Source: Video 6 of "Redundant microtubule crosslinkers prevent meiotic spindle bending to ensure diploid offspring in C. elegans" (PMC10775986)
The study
The authors film female meiotic divisions in utero, in anaesthetised adult C. elegans hermaphrodites, and remove microtubule-binding proteins singly or together to test what each does for spindle structure and chromosome separation.

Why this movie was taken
It shows an oocyte depleted of ZYG-8, a doublecortin-family microtubule-binding protein (related to DCLK1). The endogenous gene carries a GFP tag, and RNAi against GFP (24–26 h feeding) removes the tagged protein. Green is mNeonGreen::tubulin (spindle microtubules); red is mCherry::H2B (histone, chromosomes). Single panel, single focal plane, spinning disk confocal, 100x objective, focus adjusted by hand. The methods give 5 s between image pairs, so 159 frames would be about 13 min if none were dropped. No clock or scale bar is visible in the frames shown; camera pixels were 65 or 46 nm, but which applies here is not stated.

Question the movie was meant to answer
When ZYG-8 is depleted, how do the shape of the spindle and the distance between the separating chromosomes change over time during anaphase?

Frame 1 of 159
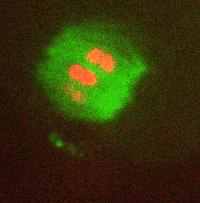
The oocyte is probably in metaphase, with its chromosome partners still joined and a misshapen spindle around them. *C. elegans* oocytes lack centrosomes, so motors and crosslinkers sort microtubules into a bipolar barrel holding six joined pairs: homologs in meiosis I, sister chromatids in meiosis II. In wild type, the spindle then shortens and turns end-on to the cortex, cohesin is cleaved, and chromosomes separate, first within a short spindle (anaphase A) and then as the microtubules between them elongate (anaphase B). One set is discarded in a polar body. Removing ZYG-8 tests whether this microtubule-binding protein supports that sequence; in other work its loss gives longer, bent metaphase spindles with abnormal poles (PMC11398696).

Mid-spindle, H2B marks two parallel, two-lobed bodies and a fainter third, probably out of focus. The lobes suggest joined partners side by side, their long axes toward the poles; two already separated chromosome sets seem less likely given the third body. Tubulin fills a wide, rounded mass instead of a compact, tapered barrel, and is densest along one flank facing the chromosome ends, perhaps a broad, unfocused pole. A single plane could exaggerate that asymmetry, so pole number remains uncertain, and nothing here yet tells meiosis I from II. A faint tubulin haze fills the cytoplasm and ends at a boundary near the spindle, which marks the oocyte's edge; small tubulin spots lie near it.

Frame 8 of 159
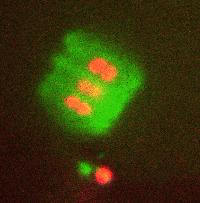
The oocyte is still holding its chromosome partners together: over roughly 35 s, if no frames were dropped, anaphase has not begun. The third H2B body has come into focus as another two-lobed structure parallel to the others, strengthening the reading of joined pairs aligned side by side. Their lobes remain in contact and no farther apart, as expected while cohesin still holds them. The pairs brighten and dim at different times, which reflects refocusing rather than chromosome change.

Tubulin stays densest along the same broad flank, making a lasting asymmetry more likely than a single-plane accident. On the opposite side, microtubules now appear as several blunt lobes, probably bundles that have not gathered into one pole, although the new focal plane may simply have revealed them.

A compact H2B ball beside a tubulin spot has also come into view away from the spindle, at the very edge of the oocyte's cytoplasmic tubulin haze. That place suits chromatin of an earlier polar body better than sperm chromatin inside the egg, but these frames cannot settle it, so the meiotic division remains provisional.

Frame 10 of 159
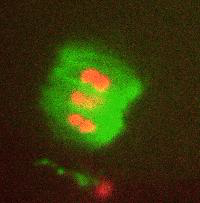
The oocyte is still holding its chromosome pairs together, but the spindle is not holding them in a steady row. Over about 10 s, the two lobes of each H2B body stay in contact, so anaphase has not started. The row itself tilts progressively while the bivalents' long axes turn little: the bivalent nearest the compact H2B ball shifts relative to its neighbours, toward the dense tubulin flank. Its pole-directed forces may be briefly unequal, although refocusing could contribute.

That flank stays dense but becomes notched, with a bulge on either side, suggesting a broad pole of separate bundles rather than one focus. The opposite lobes look less distinct, so their earlier separation may partly depend on focal plane.

The H2B ball shifts along with the spindle, as drift of the whole oocyte or worm would produce, and dims as a beaded tubulin strand appears beside it. Focus may have revealed the strand, which does not settle whether this is a polar body or sperm.

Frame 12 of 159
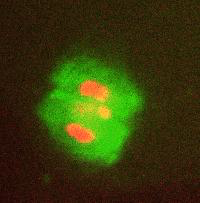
The oocyte still shows no convincing start of anaphase: over about 10 s, the two outer bivalents keep their homologs in contact and hold their spacing and orientation, so the tilt of the row has stopped progressing.

Between them, the middle bivalent's H2B fades while a small, compact body emerges nearer the dense tubulin flank. Early homolog separation could leave such a gap, but chromosomes usually part nearly together in anaphase, and the neighbouring bivalents remain intact. More likely, focus has moved from one bivalent to part of another lying deeper or shallower; the H2B ball also vanishes and the tubulin strand almost does. If so, that bivalent sits toward one flank, hinting at imperfect alignment.

The dense flank's notch is now shallower, while blunt tubulin lobes with a cleft between them are again distinct opposite. Their return favours real, poorly gathered bundles whose visibility depends on focal plane, rather than a spindle that has rapidly reorganized.

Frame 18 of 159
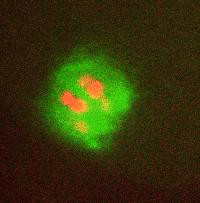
The oocyte still appears to be in metaphase after about 30 s, with chromosome partners held together but poorly aligned, while the spindle has begun to shorten. Along the chromosomes' long axes the tubulin mass loses roughly 15% of its length, most of it in the second half of the interval, and its width also falls by about 10%. In wild type, such shortening leads into anaphase (PMC8225387), so the spindle may be preparing to separate its chromosomes, although a changed plane could account for part of it.

Midway through the interval, two small H2B bodies faced each other across the middle of the spindle, resembling a separated pair. The one farther from the dense tubulin flank then filled in as an intact two-lobed body, while the other faded. This supports the earlier reading that the small body belongs to a different chromosome pair at another depth. The newly focused pair sits away from the dense flank, out of line with its neighbours, so the chromosomes probably do not share one flat plate. Uneven forces in a spindle lacking ZYG-8 could cause this, but one movie cannot show that.

Tubulin remains densest on the same flank, now notched again with a small projecting tip. The opposite cleft is lost, probably because focus changed.

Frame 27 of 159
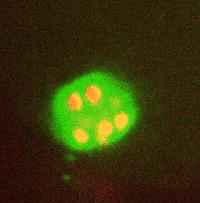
The oocyte has entered anaphase: cohesin has probably been cleaved, and the joined partners are moving apart. About 15 s in, the lobes of two neighbouring pairs begin to part along their long axes, and their separation grows by some 15-20% over the next 15 s. The spindle keeps shortening meanwhile, and the gaps between parting partners look poor in both H2B and tubulin, perhaps because material left between them keeps microtubules out.

In the last 5 s step the sets suddenly appear about twice as far apart, on an axis turned by roughly 25° and with other chromosomes in view. No chromosome moves that fast, so this is mostly a new focal plane, perhaps with time lost; the true distance gained at onset is not known.

The microtubule mass loses its notch and projecting tips, leaving a rounded body with no distinct poles. It brightens, in line with the rise in microtubule number reported for wild-type early anaphase (PMC8225387), but the signal is near its display limit, so its evenness says little. Chromosomes now lie nearer opposite edges although the spindle has not lengthened, which fits anaphase A. Depleting ZYG-8 has therefore not prevented separation from starting; whether anaphase B elongation follows remains open.

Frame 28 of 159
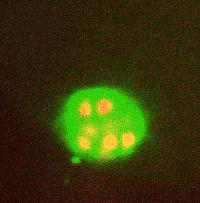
The oocyte stays in early anaphase with no measurable elongation of the spindle over about 5 s, but the spindle itself is moving. The two sets turn together by roughly 10-15°, keeping their arrangement, and the tubulin mass shifts toward the nearby edge of the oocyte. That edge, where the cytoplasmic tubulin haze ends, hardly moves or turns, so this is the spindle moving inside the oocyte more than the whole worm drifting. In other *C. elegans* oocytes the spindle turns from parallel to perpendicular to the cortex around this time, by pulling attributed to dynein (PMC7571700); the same process probably acts here without ZYG-8.

A small H2B body brightens between the two sets, nearer the lower set, where only a haze was visible before, while a faint body across the spindle fades. This pattern fits refocusing onto another chromosome, which may lag behind its neighbours. An H2B extension still reaches poleward from the middle chromosome of the same set, probably an overlapping chromosome. Chromosomes therefore seem spread along the axis, as the uneven metaphase row might predict, but one plane cannot confirm a laggard.

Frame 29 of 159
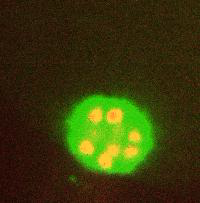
The oocyte's spindle keeps turning and closing on the cell edge in early anaphase, with no gain in separation along the pair that can be followed on one side. The two sets turn by another 10-20° together and the tubulin mass comes nearer the edge, which itself stays put, so the spindle is probably being turned end-on to the cortex as in wild type. The tubulin mass stays rounded, without distinct poles or clear elongation, so anaphase B is not yet evident.

The poleward H2B extension has resolved into a separate, compact chromosome beside its neighbour, supporting the earlier reading of overlap. The small body between the sets has faded to a trace, while another brightens on the opposite flank, where only haze showed before. Such quick swaps favour refocusing over chromosome movement, and they leave the second pairing unreliable. The new body lies much closer to the neighbouring chromosome than the tracked partners lie to each other. It could come from a late-separating pair, or be a chromosome lagging from either set; one plane cannot distinguish these.

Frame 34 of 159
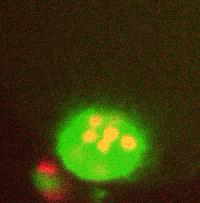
The oocyte's spindle has reached the cell edge, while its chromosome sets scarcely move farther apart. Within about 25 s the gap between the tubulin mass and the edge of the cytoplasm shrinks by more than half, and the axis between the sets now meets that edge steeply. A spindle docked end-on like this can place one set where a polar body would form.

The two trackable pairs go out of focus by the current frame. When last clearly seen, about 5 s earlier, their separation had grown by only 2-4% over 20 s, within measurement error, with the lower chromosomes almost at the edge of the tubulin mass. Chromosomes near the rim of a spindle that does not lengthen still fit anaphase A.

The current focal plane cuts through four strong H2B bodies nearer the middle, two of them touching, while the tracked chromosomes fade. They disappear and return between planes, so the apparent collapse is not real. The sets probably tilt or scatter through depth, which makes "laggard" uncertain.

Beside the spindle, outside the oocyte's tubulin haze, this plane also reveals two H2B masses with tubulin between them, probably a first polar body. If so, this is meiosis II and the separating partners are sister chromatids.

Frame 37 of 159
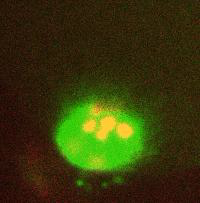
The oocyte remains in early anaphase, with no convincing gain in chromosome separation over about 15 s. Four strong H2B bodies hold almost the same arrangement at the start and end, two still touching, while the spindle stays beside the cell edge. The tubulin mass keeps its rounded shape and about the same size, so there is still no sign of anaphase B elongation.

In between, focus swings briefly to a depth where only two bodies are strong and the lower set is absent, then returns past its starting plane, where the lower chromosomes reappear near the spindle edge. This strengthens the reading of sets tilted or scattered through depth, so in-plane distances probably underestimate separation. Two chromosomes that touch in projection need not be unseparated partners.

The neighbouring structure shows two H2B masses flanking tubulin more clearly before fading with focus. A first polar body remains the likeliest reading.

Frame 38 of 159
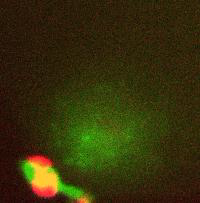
The oocyte's anaphase cannot be followed here: focus has left the spindle, so its tubulin is only a broad haze and its chromosomes have almost vanished. A spindle this large would not disassemble in about 5 s, and the haze sits where the spindle was, so neither microtubule loss nor chromosome movement should be inferred.

The new plane instead sharply shows the neighbouring structure. H2B forms caps on opposite sides and also overlaps tubulin through the middle. A thick tubulin strand leads from it to another small H2B spot, perhaps the strand glimpsed earlier. In a control oocyte of this study, the chromosome set just extruded into a polar body looks much the same: H2B capping a small ball of leftover microtubules outside the egg. Together with its place beyond the edge of this oocyte's cytoplasm, that makes a first polar body the best reading and tilts the case toward meiosis II, with sister chromatids separating. A polar body of an adjacent embryo remains possible.

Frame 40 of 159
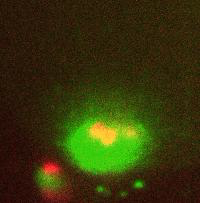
The oocyte's spindle is still intact and probably still in early anaphase: a dense tubulin mass reappears within about 5 s once focus leaves the neighbouring structure, supporting the reading that its apparent loss was only a change of depth.

This plane cuts the spindle where H2B marks two touching chromosomes and a fainter third, all toward the flank away from the small tubulin spots. The rest of the mass, where the lower chromosomes were seen before, is filled with tubulin but holds no clear H2B. That set probably lies at another depth, which fits a spindle tilted relative to the focal plane, so separation cannot be measured here.

The microtubules form a smooth oval without distinct poles. The oval is broader across the presumed separation axis than along it, giving no sign of anaphase B elongation, although a slice through a tilted spindle would look foreshortened. The possible polar body fades with depth, and its identity stays open.

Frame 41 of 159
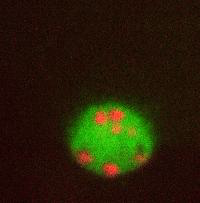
The oocyte is in anaphase, with two chromosome sets well apart inside a spindle that still has not elongated. The recording changes here: background and brightness of both channels drop at once, as when acquisition is restarted with new settings, so the time since the last frame is unknown and intensities cannot be compared across it. Both sets now lie in one plane, in nearly the arrangement last seen before focus was lost and only about 10% farther apart, so little separation was missed.

Three H2B bodies of the lower set follow the curved rim of the tubulin mass, with almost no microtubules visible beyond them. Opposite, two strong bodies lie close to the rim and two weaker ones sit further inward, either slices of chromosomes at other depths or chromosomes trailing the set. The sets lie about three quarters of the spindle's length apart, and tubulin fills the space between them. The lower set has come level with or just past the oocyte's edge, consistent with a spindle docked end-on at the cortex.

The mass is still somewhat broader across than along the axis. Chromosomes near the edges of a rounded, poleless spindle fit anaphase A; anaphase B elongation is still not evident. Seven visible bodies, with twelve expected, mean neither set is completely seen.

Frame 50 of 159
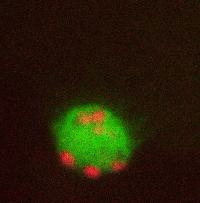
The oocyte pauses in anaphase, its chromosome sets holding their distance for about 45 s while the spindle changes shape around them. Pairings that can be followed across the spindle gain no more than about 3%, within measurement error, and the tubulin mass does not elongate. A pause of this length is not abnormal in itself: in the study's control oocyte the sets also stay nearly the same distance apart for about a minute before anaphase B pulls them apart. Only a longer delay would point to weak elongating force without ZYG-8.

The lower chromosomes, especially the one on the side nearer the fading inner bodies, draw roughly 10% closer together and now protrude past the tubulin rim, beyond the line of the oocyte's edge. The mass narrows by a similar amount. Microtubules outside this set have probably disassembled, as poleward microtubules do in normal *C. elegans* anaphase, leaving those between the sets.

The upper chromosomes blur and the inner bodies fade while the lower set stays sharp, so a focal shift may account for some of the narrowing. The inner bodies hold their positions until they fade, making rapid catching-up by laggards unlikely.

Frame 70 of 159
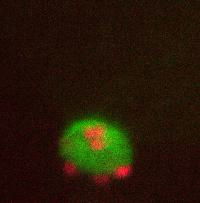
The oocyte still makes no anaphase B elongation over about 100 s, and its two chromosome sets even come about 10-12% closer in this plane. After a brief focal excursion hides the upper set, the approach is gradual over the last 50 s. The tubulin mass flattens along the same axis, by roughly 15%, and barely changes across it. Roughly four minutes after separation began, a wild-type spindle would normally be elongating, so depletion of ZYG-8 has probably left too little outward force. The approach itself could be slow shortening of a weakly braced spindle, or further tilt, since the lower chromosomes change brightness unequally.

The three upper H2B bodies return in the same arrangement, including the inner one, so its fading was focal and it has not clearly caught up. They remain embedded in tubulin, while the lower set sits outside the rim. Tubulin dims toward the lower set and stays brighter around the upper rim, perhaps through uneven microtubule loss, although bleaching and tilt could contribute.

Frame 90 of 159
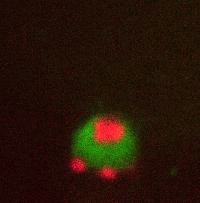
The oocyte still shows no anaphase B elongation over about 100 s, but one chromosome set has become much more compact. The upper H2B bodies merge over the first 50 s into one bright mass, then the mass moves outward until it reaches the tubulin rim. Chromosomes may be gathering there, the inner one included, although a plane cutting more overlapping chromosomes would look similar. The lower three stay spread out, their spacing nearly unchanged, so the two sets are behaving differently. Their unequal brightening and fading indicates continuing tilt or refocusing.

The distance between the sets dips, then recovers by about 10% as the upper mass moves outward, ending close to where it began. That weakens my earlier suggestion of a steadily collapsing spindle.

Tubulin meanwhile shrinks by roughly 10% along both axes and dims, probably as microtubules disassemble, with some bleaching. The late gain in distance thus comes from chromosomes reaching the spindle edge rather than from elongating microtubules, consistent with weak outward force without ZYG-8.

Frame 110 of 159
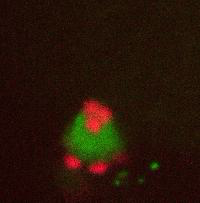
The oocyte is now moving its chromosome sets apart again, late and slowly: over about 100 s the distance between them grows by roughly a quarter, steadily enough that refocusing alone is unlikely to explain it. The earlier stall was therefore a delay, not an end to separation.

The upper chromosomes account for most of the gain, because their outer members push beyond the tubulin rim while the lower three keep nearly the same arrangement outside theirs. The tubulin mass does not clearly lengthen overall. It tapers around the upper set, probably as microtubules there disassemble, yet the tubulin-filled gap between the sets widens. That could be weak, delayed anaphase B, with microtubules between the sets pushing outward, or the upper chromosomes being squeezed from the spindle.

The upper H2B mass resolves into at least three lobes, one still trailing inward, so the compaction I described earlier was probably partly overlap in the focal plane. Without ZYG-8, separation looks slow and unevenly coordinated, although tilt still limits the measurement.

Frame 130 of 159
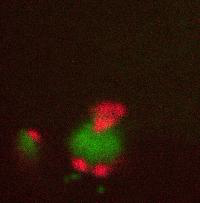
The oocyte's separation slows but does not stop: over about 100 s the gap between the chromosome sets grows by roughly 5-10%, against about a fifth in the interval before, after a short standstill at the start. Meanwhile the spindle loses its taper around the upper set, mostly within the first 65 s. Microtubules there have probably disassembled, so those chromosomes now sit largely outside a dimmer, oval tubulin mass that fills the space between the sets. The mass is shorter along the separation axis, so the remaining microtubules have not clearly elongated.

The upper set also slides off-centre as its lobes blend together. Two lower chromosomes draw closer while the third fades, perhaps through clustering or tilt.

The neighbouring structure, with an H2B cap on persistent tubulin, comes into focus. It and the small tubulin spots swing around the spindle by roughly 60°, while the spindle barely turns. They lie outside the oocyte's cytoplasm, so polar body remnants sliding over the egg surface would explain why they move independently of the spindle.

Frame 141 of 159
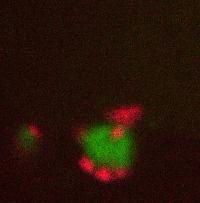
The oocyte's chromosome sets are still creeping apart: over about 55 s the upper set as a whole moves 5-7% farther from the lower one, mostly in the first half of the interval. The gain comes from its outer mass, some 8% farther away, while the inner body keeps its distance. The upper set is therefore stretching out along the axis rather than moving as one block, although changing focus affects which lobes are seen. The tubulin mass looks rounder, about 10% longer along the separation axis. With the inner body beside it stationary, a different slice is a likelier cause than renewed anaphase B.

Refocusing also brings back the third lower chromosome, so its earlier fading was not clustering, and reveals faint H2B on the spindle's flank toward the neighbouring structure, perhaps a scattered or lagging chromosome. In the upper set, H2B linking the outer mass to the inner body fades. The inner body, still embedded in tubulin, is probably a separate chromosome that has not caught up.

The spindle turns steadily by roughly 12° and drifts away from the neighbouring structure, which hardly moves. This supports independent movement, perhaps by cytoplasmic flow. Without ZYG-8, the chromosomes have separated, but remain unevenly gathered around a rounded spindle.

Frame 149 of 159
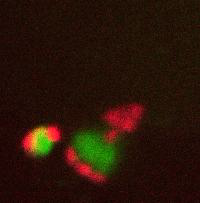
The oocyte's spindle is now shrinking between its chromosome sets rather than pushing them apart. Over about 40 s the tubulin mass thins by roughly a quarter along the separation axis but keeps its width, leaving a dim oval that lies parallel to the lower set. The inner H2B body, embedded in tubulin before, now sits at or beyond the rim. It is no farther from the lower chromosomes, so the microtubules probably disassembled around it rather than pushing it out, although refocusing may exaggerate the thinning.

The outer upper mass gains perhaps 8% from the lower set, but its visible lobes change, so this is weak evidence for renewed anaphase B. The lower three keep their spacing as the whole spindle turns by about 20° and drifts back toward the neighbouring structure. The faint H2B on that flank fades with focus, leaving its identity open. The neighbour sharpens into two H2B caps on persistent tubulin, still consistent with a first polar body.

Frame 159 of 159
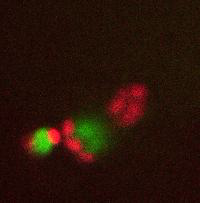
The oocyte ends the movie with separated chromosome sets around a shrinking remnant of spindle. Over about 50 s the distance between them dips as focus shifts, then ends roughly 5-8% larger; part of that gain arises because the inner body drops out of view. The tubulin mass meanwhile dims and loses roughly a quarter of its width along the lower set. Microtubules persist beside the lower chromosomes, but a tubulin-poor gap now lies before the upper set, so little visible spindle remains to push it outward. Disassembly probably continues, with refocusing and bleaching contributing.

The inner H2B body fades within about 10 s, too abruptly to show it catching up. The upper set finally resolves into about four lobes, probably a different slice of its chromosomes. Both sets turn together by roughly 10-15° and drift toward the nearly stationary neighbour, approaching its H2B cap in projection. A first polar body sitting over the place where the second would form could lie just there.

At least 11 minutes after separation began, anaphase A had parted the chromosomes and they had crept farther apart late on, but the tubulin between them never elongated. Weak outward force without ZYG-8 fits this, although tilt and the unresolved meiotic division limit the conclusion.

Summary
*C. elegans* oocytes build spindles without centrosomes, then separate chromosomes first inside the spindle (anaphase A) and later by elongating it (anaphase B). This ZYG-8-depleted oocyte starts with joined chromosome pairs, poorly aligned in a wide microtubule mass without clearly focused poles. The mass shortens by roughly a quarter along its axis between about 1 and 2 min (frames 14-26), and the pairs begin to part at about 1.7 min. By 2.7 min the now rounded spindle has turned and moved to the edge of the oocyte, as wild-type spindles do. The lower set then sits outside the tubulin rim, at or beyond the cell edge, while the upper set stays embedded.

Separation stalls and dips until about 6.3 min (frame 76), then the sets creep apart to the end, finishing about 1.6-1.7 times as far apart as at 7.4 min (frame 90), with focus and tilt adding scatter. Meanwhile the tubulin mass shrinks and fades to a remnant beside the lower set. The recording settings change at frame 41, so an unknown time may be missing there and all later times are minimum values.

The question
The movie answers this partly. Spindle shape changes from broad and irregular (frame 1) to compact and rounded (27), then to a smaller oval (90) and a shrunken remnant (159). Chromosome distance grows slowly at first (20-26); the jump at 26-27 is mostly a change of plane. It then barely changes (29-50), falls by 10-20% (50-76), and rises gradually (76-159), fastest around 90-110.

In the study's control movie, the sets also pause, for about a minute, but then double their distance within about 3.5 min while the tubulin between them narrows and roughly doubles in length. Here the sets end only about 1.4 times farther apart than at frame 41 after nearly 10 min, and the tubulin never elongates. This agrees with other work in which ZYG-8 is needed for anaphase B elongation (PMC11398696), although outward movement is not abolished. One plane, tilt, an unknown scale and a single control prevent reliable rates.

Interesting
1. The neighbouring structure (38, 159) carries H2B caps on a tubulin ball, lies beyond the oocyte's edge and moves around it independently of the spindle (110-130). The control's newly extruded polar body looks the same (S1 Video), so this is probably a first polar body and the division meiosis II. Confidence is moderate; it could belong to an adjacent embryo. Z-stacks with chromosome counts and a membrane marker would settle it.

2. The two sets leave the tubulin mass at different times: the lower, at the cell edge, early; the upper, facing the cytoplasm, mostly after 9 min, clustered rather than spread. Another ZYG-8-depleted oocyte in this study (S7 Video) shows a similar spread set at the edge and a clustered inner one. Cortex and cytoplasm may influence the two sides differently. Confidence in the asymmetry is moderate, in its cause low. Volumetric imaging and tubulin photobleaching at both sides, with and without ZYG-8, could test it.

3. The sets creep apart while the tubulin between them shrinks and a gap opens before the upper set. Residual microtubules could push early on, but cortical pulling, formation of a polar body around the outer set, or cytoplasmic flow may contribute. Confidence is moderate for the movement, low for its source. Cutting the central spindle, depleting dynein, and tracking cytoplasmic granules would separate these.

